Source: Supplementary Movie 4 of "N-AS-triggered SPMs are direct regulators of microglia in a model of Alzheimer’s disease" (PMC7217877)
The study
The authors examine N-AS, a lipid, and pro-resolving lipid mediators in brain cells, and test in mouse models and in cultured human microglia whether they affect microglial behaviour, including phagocytosis.

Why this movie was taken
It is one of six live-cell bead phagocytosis conditions. SV40-immortalised adult human microglia were exposed to amyloid-beta 1-42 (50 µM, 24 h); this is the condition with amyloid-beta but without N-AS. The other movies cover cells without amyloid-beta, with N-AS, or with N-AS plus the 5-LOX inhibitor zileuton. Green: FITC beads, pre-opsonised in serum and added just before filming. Cells carry no stated label; the grey image appears to be transmitted light. The paper does not identify the small dark objects around the cells. Single panel, laser scanning confocal microscope. Images were taken every 5 min, for 2 h according to the methods; no clock is printed, and the file's frame count does not match this simply. Scale bar 30 µm.

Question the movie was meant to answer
Do amyloid-beta-exposed microglia without N-AS take up beads during filming, and if so, when and how many?

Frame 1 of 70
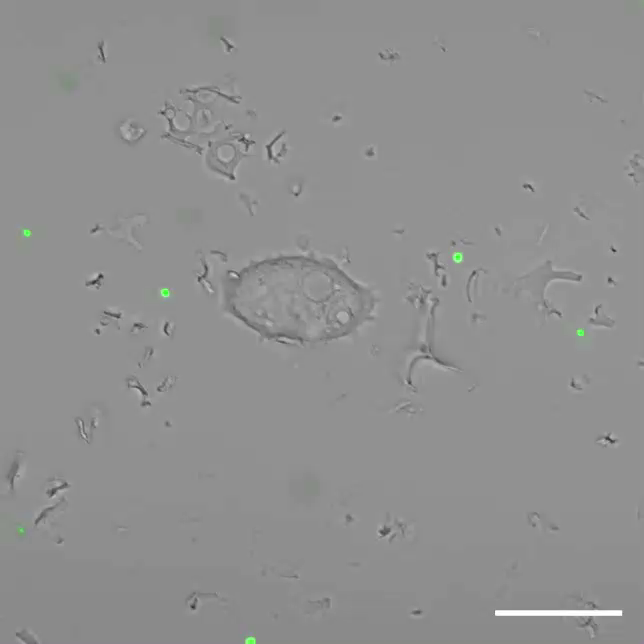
The system is an adult human microglial cell, the brain's resident phagocyte, kept in culture and exposed to amyloid-beta before meeting serum-opsonised FITC beads. In phagocytes generally, Fc and complement receptors bind serum proteins on such a target, local actin assembly pushes the membrane around it, and the sealed phagosome moves inward to fuse with lysosomes. The movie tests whether this cell can complete that sequence without added N-AS, so a bead must first come into reach, by drifting or by the cell's own crawling or probing.

For now, uptake has not begun. The one large intact cell, about 35 by 20 µm, is a compact oval with short projections along its margin and no long leading process, so it shows no clear polarity toward a target. The nucleus-like outline inside it is a smooth, featureless disc about 7 µm wide, so it may be the nucleus but could equally be a large vacuole; the smaller bright one is probably a vacuole. Neither carries FITC signal. The sharp beads, roughly 2 µm across, all lie free, the nearest about 15 µm from the cell edge, while faint blurs are probably beads still above the focal plane. The smaller vacuolated bodies nearby look thin and angular with round gaps, so they may be flat flakes of loose material rather than shrunken cells. The scattered dark objects could be amyloid-beta aggregates or cell remnants, but the image cannot tell which.

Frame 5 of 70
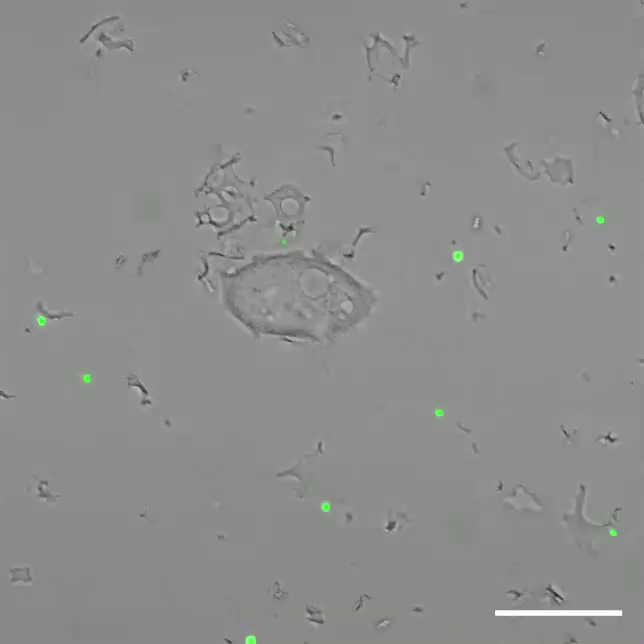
The microglial cell has not yet engulfed a bead, but targets are now being brought within its reach. It holds its place and has not stretched toward any bead, while its outline changes: the short projections along the upper margin flatten and both ends grow more angular. Local actin remodelling would explain this, though a small focus shift could contribute. A faint, probably defocused bead now lies about 3 µm from the upper margin, still outside it.

The formerly nearest bead has left its place, yet no FITC signal appears inside the cell, so it probably drifted away. Two other beads and several dark objects stay fixed, presumably stuck to the dish, whereas most loose material is rearranged between acquisitions, consistent with drift in the medium. The vacuolated bodies travel nearly 20 µm toward the cell, and one separates from the cluster. They could be weakly attached remnants carried by flow; active crawling or pulling by the cell cannot be excluded, but no connecting process is visible.

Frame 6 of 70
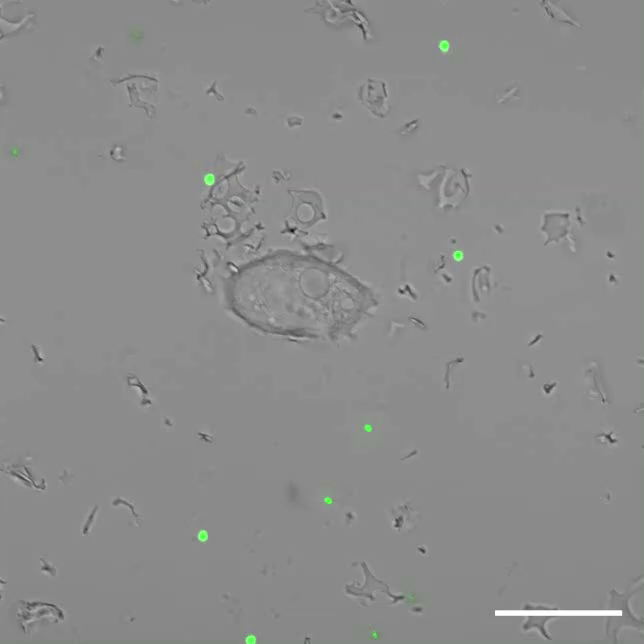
The microglial cell still has no bead inside it, and its closest approach to a target has come to nothing. The faint bead just above its upper margin is gone, with no FITC signal in the cytoplasm or on the membrane, so it most likely drifted off or out of focus before a stable contact formed.

The cell stays in place but its edge remains active. The left end becomes rounder, and a thin curved fold or flap now lies against the upper margin near where that bead was. This could be a membrane ruffle, but equally a fragment that settled there; it holds no bead. The small refractile, non-fluorescent object at the upper left margin has been there since the first frame, so it was not captured now.

The vacuolated bodies shift only about 2–4 µm while loose material still rearranges, so they are probably now lightly anchored beside the cell. A bead touches the cluster's outer edge, which may show sticking but not uptake, and it lies about 20 µm from the microglial cell.

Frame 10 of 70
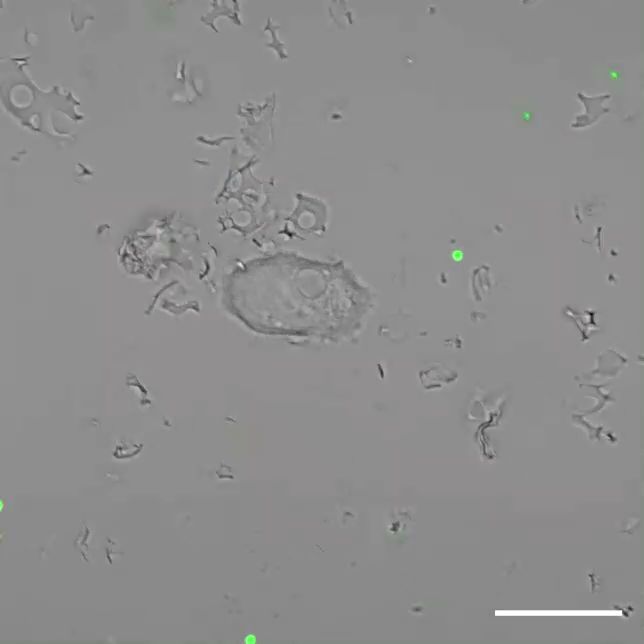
The microglial cell still has not taken up a bead, and now has fewer within reach: the three beads below it have gone and the nearest in-focus one, apparently stuck to the dish, lies about 20 µm away. No FITC signal appears inside the cell, so the missing beads were carried off rather than eaten. The bead touching the vacuolated cluster is also gone, so that contact was transient.

The cell remains in place without a leading process, but its right end loses its pointed tip and becomes blunter with a fine fringe, suggesting local retraction. The small vacuole there is no longer distinct; it may have shrunk, fused or left focus. The curved flap has disappeared without enclosing anything, so it was either a short-lived ruffle or a passing fragment. By contrast, the refractile object stays at the upper left margin, suggesting adhesion, though not engulfment.

A large clump now lies roughly 5 µm from the cell's left end. It probably drifted in, and its composition is unknown.

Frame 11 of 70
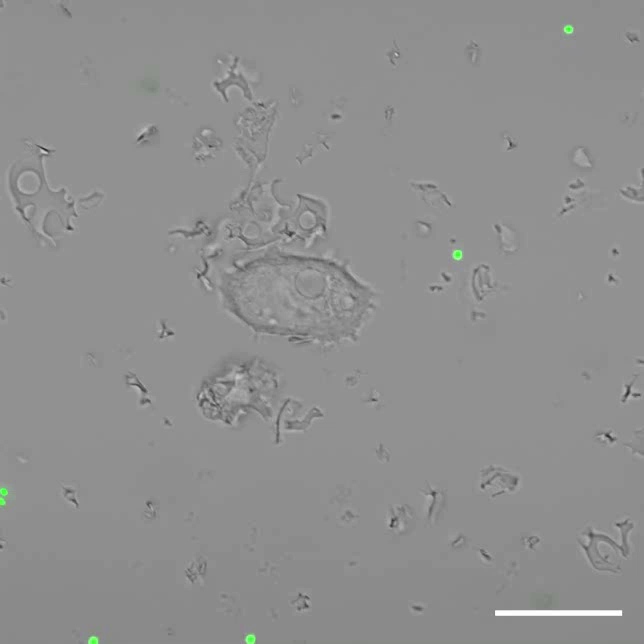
The microglial cell still has no FITC signal inside it, and its nearest sharp bead remains fixed about 20 µm away. The cell again holds its place but reworks its edge. The blunt right end regains a point with fine spikes, so the earlier retraction was local and reversible, consistent with actin-driven probing rather than migration. A thin fold now runs along the upper left margin, where the refractile object is no longer clearly separate. A ruffle may be covering it, but focus or overlap could look the same.

The large clump passes the cell without being captured. It moves nearly 40 µm to lie about 7 µm below the cell, keeping its general form and accompanied by two neighbouring fragments, which favours passive drift. The vacuolated cluster instead stays near the upper margin, and one body now seems to touch it, supporting weak anchorage.

The small vacuole at the right end is distinct again, so its earlier disappearance was probably a focus effect rather than fusion or shrinkage.

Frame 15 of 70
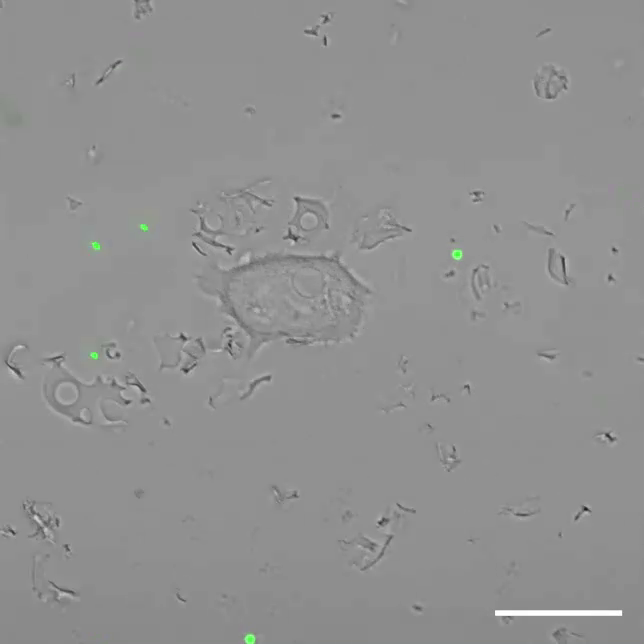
The microglial cell is now sending membrane outward on one side, but it still contains no FITC signal and has taken up no bead. A thin, pale sheet spreads about 6 µm from its left end, and a short process emerges from the lower left corner. The process first reaches nearly 10 µm, then shortens and broadens, while the sheet persists. That fits lamellipodial probing driven by actin assembly, although an attached fragment could contribute to the sheet. The cell body stays put, so this is not yet migration.

Three beads arrive on that side, the nearest about 17 µm beyond the sheet. The protrusions appeared before these beads, so the beads did not evidently trigger them. Non-fluorescent fragments lie close to the lower left edge, but engulfment is not visible.

The large clump drifts away, and a vacuolated body travels about 50 µm with its shape largely kept, supporting passive transport. The cluster above the cell partly disperses while one vacuolated body stays, so only some of it was firmly anchored.

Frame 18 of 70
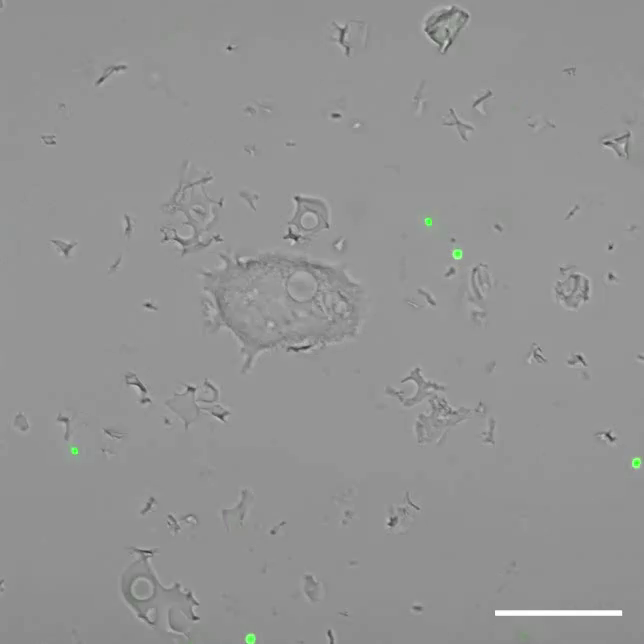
The microglial cell keeps probing from its left side but has still caught nothing, because its targets are carried away faster than it reaches them. All three beads that had arrived there are gone, with no FITC signal in the cell, so they most likely drifted off. The loose fragments by the lower left edge also leave without visible engulfment. The nearest beads, one new and one fixed, are now over 20 µm away on the opposite side.

The smooth pale sheet gives way to a rougher, shorter fringe with spikes above it. A lamellipodium that failed to adhere and folded back into ruffles would explain this, though attached debris could contribute. The lower left process instead narrows and lengthens by about 3 µm. The nucleus-like outline and left margin shift 1–2 µm the same way while the right tip blunts, perhaps a slight lean toward the probing side; it is too small to call migration.

Frames 16 and 17 match even in loose debris, so they are probably one acquisition shown twice, not a pause.

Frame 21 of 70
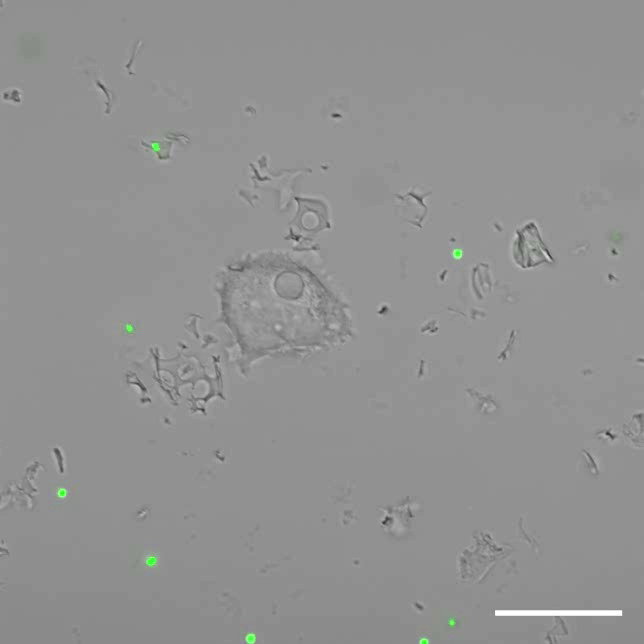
The microglial cell draws itself in rather than reaching a target, and it still contains no FITC signal. Its long axis shortens by about 5 µm as the right end retracts and the ruffled left fringe withdraws, while the body deepens slightly toward the lower left. The nucleus-like outline moves about 3 µm left over two steps, which strengthens the earlier hint of a lean. Actomyosin contraction against a remaining lower-left attachment would probably explain this. Because the left margin did not advance, it is a shape change rather than net crawling. The lower-left process shortens, then becomes a broad, pointed corner with a pale flap beside it, which could be new membrane or a stuck fragment.

A vacuolated cluster passes within about 2–3 µm of the left margin without being held, then moves roughly 18 µm away with its arrangement kept, so it probably drifted. The nearest bead, newly arrived, is over 20 µm away. Frames 18 and 19 match, probably another duplicate.

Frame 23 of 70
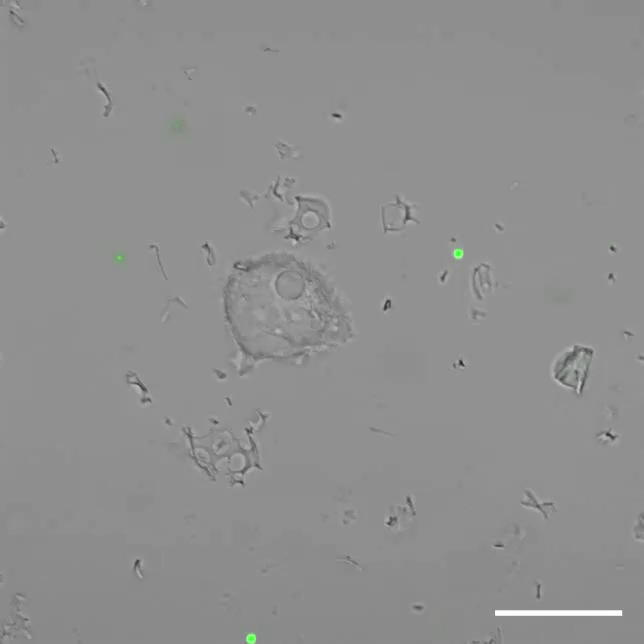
The microglial cell has stopped leaning and is tightening its left side into a smooth curve, still with no FITC signal inside. That margin withdraws another 1–2 µm and loses most of its fringe, while the nucleus-like outline and right tip barely move. This agrees with the earlier reading of a shape change rather than crawling. Cortical actomyosin tension probably rounds the edge between its attachments. One attachment may be the lower-left corner, which persists as a short foot. The pale flap stays with that foot as loose debris around it is replaced, so it is firmly attached, though it could still be membrane or a stuck fragment.

The bead nearest the left side is no longer there; the faint one now about 25 µm from that margin could be the same bead, drifted, or a new arrival. The vacuolated cluster travels another 19 µm or so with its arrangement unchanged, further supporting passive transport, whereas the single body above the cell remains anchored. Without close targets, this interval tests supply more than the cell's ability to engulf.

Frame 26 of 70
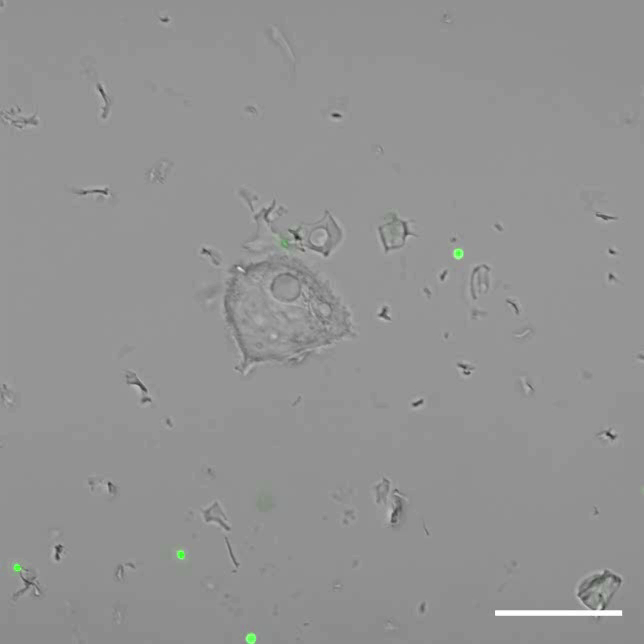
The microglial cell has a bead signal close to its membrane again, but no uptake. A faint, irregular FITC signal lies about 3–4 µm above its upper margin, among fragments beside the vacuolated body. It appears only in the latest step, so a weakly focused bead probably drifted in and may have lodged there. The cell forms no visible cup around it, and its interior remains free of FITC.

The left edge straightens and the lower-left foot narrows to a small spiky tip as the pale flap largely disappears. Retraction along a persisting attachment would explain this, though debris may have detached.

The vacuolated cluster and the distant large clump move about 25 µm in the same direction in one step, strong support for bulk flow. The clump then continues similarly while the cluster leaves view. The body above the cell shifts about 5 µm closer, so its anchorage is looser than I suggested. Frames 23 and 24 match, probably another duplicate.

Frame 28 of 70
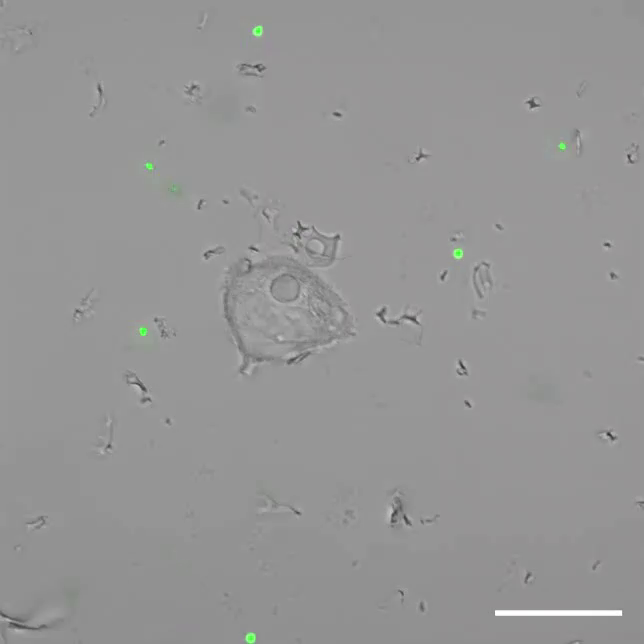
The microglial cell loses its latest candidate target without engulfing it. The FITC signal above its upper margin is reduced to at most a faint trace outside the membrane, with none in the cytoplasm. The suspected lodging was therefore probably brief, with the bead drifting away or leaving focus, since no cup formed. Another bead arrives on the left, but it lies nearly 20 µm beyond the margin.

The vacuolated body settles about 3 µm closer and now appears to touch the upper margin. The cell sends no process toward it, so loose tethering or flow explains this better than pulling.

At the upper left margin, the bright refractile object now looks like a small ring about 3 µm wide. It looked like a flattened ring in frames 21 and 23 and turned bright again afterwards, so this is most simply the same attached object at another focus rather than a ruffle closing over it; it carries no FITC, so it is not bead uptake. The lower-left foot persists, consistent with an attachment, while the left edge bows slightly outward.

Frames 26 and 27 match, probably another duplicate.

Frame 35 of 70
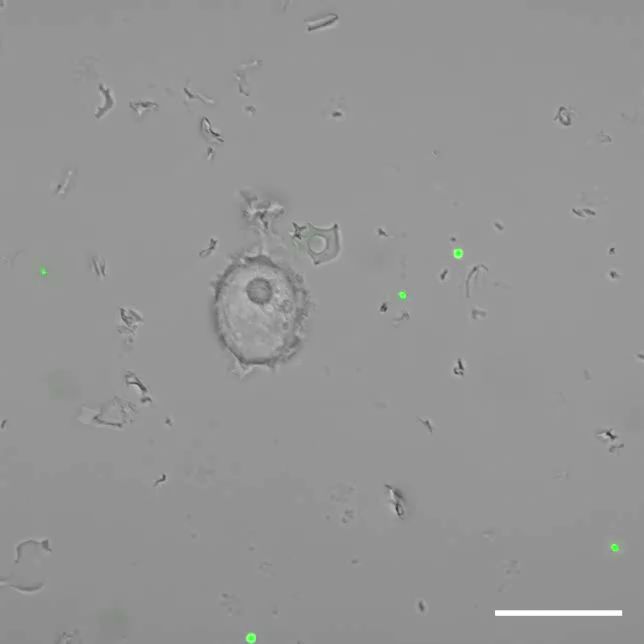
The microglial cell loses its long tapered end and rounds up, still without taking up a bead. Its right tip withdraws about 10 µm, mostly in one abrupt step midway through the interval, leaving fine lines briefly beyond the new margin that could be retraction fibres. Loss of adhesion there under actomyosin tension would explain this. The persisting lower-left foot supports a remaining attachment. The left margin advances only about 2–3 µm, most of it starting with the release, while the nucleus-like outline moves about 6 µm left, so this is mainly contraction, with at most the start of crawling. Short spikes now ring the margin, probably membrane gathered from the retracted area. As the cell rounds, the nucleus-like outline turns from paler than its surroundings to clearly darker. A rounder, taller cell would lift it to another focus, so this is probably not a change in its contents. Because the disc may be a vacuole, its persistence does not rule out mitotic rounding; stress or partial detachment also remains possible.

Before the retraction, a faint FITC signal overlay the right end but soon vanished, which fits a defocused bead passing above the cell. The nearby vacuole contains no FITC. The vacuolated body stays behind as the cell retracts, opening a gap, so it was probably attached to the dish rather than firmly to the cell.

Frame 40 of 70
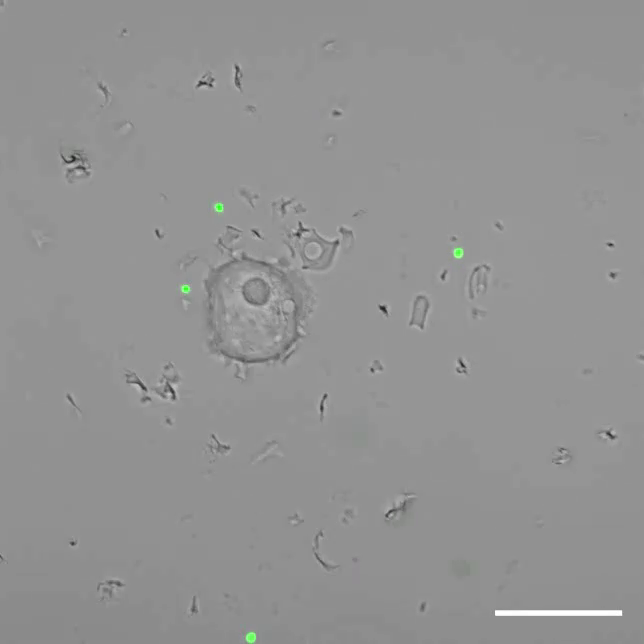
The microglial cell stays rounded but attached, and a bead now lies closer than most earlier ones, still outside it. In the latest step two sharp beads appear, one about 4 µm beyond the left margin and the other roughly 12 µm above the cell. They probably drifted in, since the cell extended no process to fetch them. No cup forms and no FITC signal lies inside.

The rounding has not progressed to detachment. The outline becomes squarer, slightly wider and shorter, as the left margin advances 1–2 µm, while the nucleus-like outline moves less than 1 µm and the lower foot persists. A thin, rough fringe remains along the right side and nearly meets the vacuolated body. Limited re-spreading under cortical tension would explain this, and it weakens the detachment reading.

Non-fluorescent fragments gather along the upper margin but are partly replaced between acquisitions, so they probably stick only loosely; engulfment is not visible. Frames 36 and 37, and 38 and 39, are probably duplicates.

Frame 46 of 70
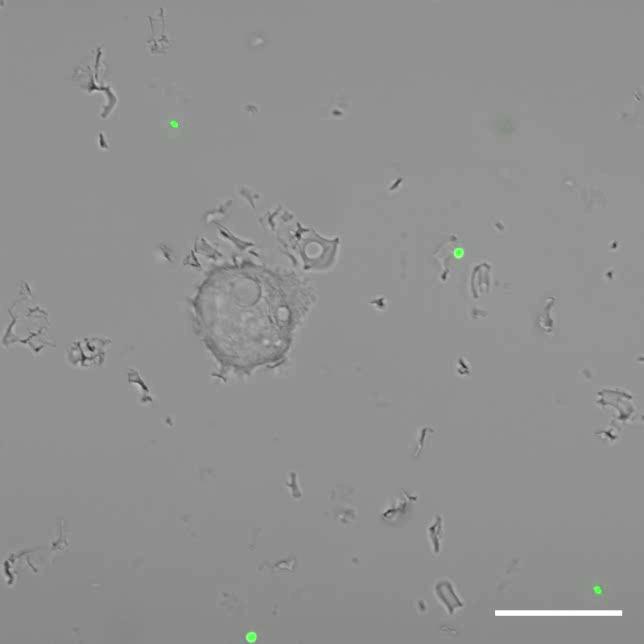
The microglial cell gets its closest contact with a bead so far and still fails to take it up. Early in the interval a sharp bead lies against the rough right-hand fringe, but it is gone by the next distinct image. No cup forms, and neither the cytoplasm nor the nearby vacuole gains FITC signal. The bead was therefore probably carried off before receptors could secure it, or it passed just above the membrane. This weakens lack of supply as the only explanation, though one brief contact cannot show that the cell is unable to engulf.

The cell meanwhile shifts slightly left. Its left margin advances about 3 µm and the nucleus-like outline about 2 µm, while the fringe stays in place and looks wider, like membrane still stuck behind the moving body. The lower foot lengthens, then is replaced by one about 5 µm further left, suggesting that attachments are being renewed. The outline's late fading is probably a focus change.

Non-fluorescent fragments collect at the upper margin without visible engulfment.

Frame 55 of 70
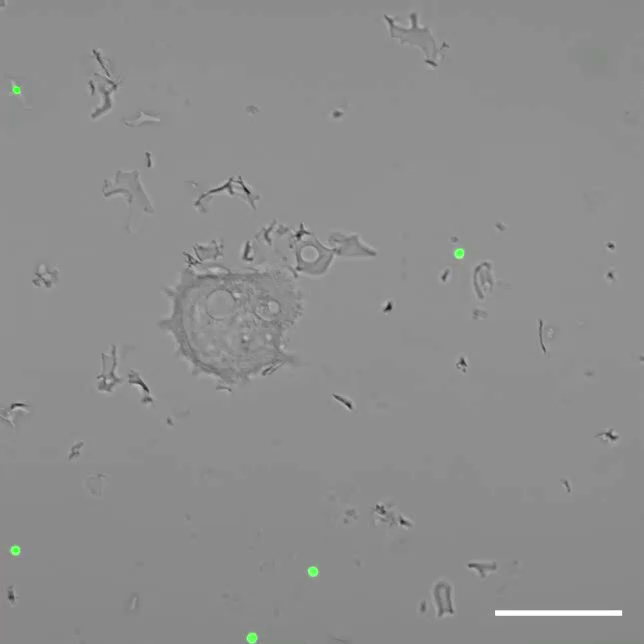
The microglial cell is now crawling slowly, still without taking up a bead. Against the bead stuck to the dish, its left margin advances about 5 µm and the nucleus-like outline about 7 µm, left and slightly downward, and the right-hand fringe, in place until now, follows by about 3 µm. Spikes form along the advancing side and a thin process trails at the lower right, which fits actin-driven protrusion with rear release. The upper edge flattens beneath fragments that stay against it, perhaps adhering, but none is visibly engulfed.

Early on, a faint FITC haze lies over the upper margin and near the vacuole, then disappears from the cell, so it was probably a defocused bead passing above. Two sharp beads about 12 µm away also leave. A fainter one then appears about 7 µm beyond a spike on the advancing side and is gone by the next distinct image, so the spikes did not catch it. By the end the nearest is almost 40 µm off, and the crawling does not follow any bead.

The vacuole gains an outer ring about 5 µm wide without FITC, from swelling, fluid uptake or focus.

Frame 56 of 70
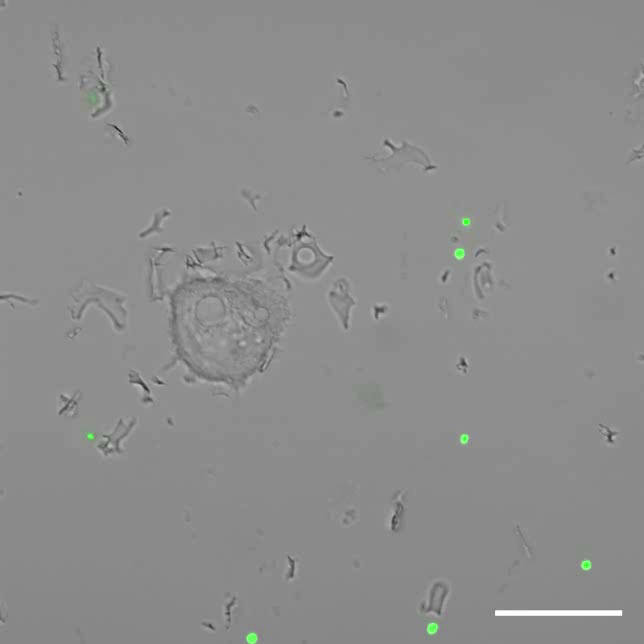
The microglial cell now follows its advance by pulling in its rear, and it still contains no bead. Measured against the fixed bead and the anchored vacuolated body, the nucleus-like outline moves about 3 µm left and downward and the right-hand fringe withdraws about 3 µm, while the left margin barely advances. That fits actomyosin contraction with rear release more than fresh protrusion. The thin process at the lower right is gone, and most spikes on the leading side are replaced by a smoother, rounder edge with one short projection at the lower left, perhaps a new or remaining attachment.

Free beads are again replaced by others, consistent with drift. The nearest sharp one lies over 20 µm beyond the lower-left margin, with a faint, probably defocused one about as far to the lower right, so this step offers no contact to test uptake.

The vacuole's wide outer ring is no longer distinct, which favours the earlier focus explanation over lasting swelling. Fragments remain along the upper margin, with no visible engulfment.

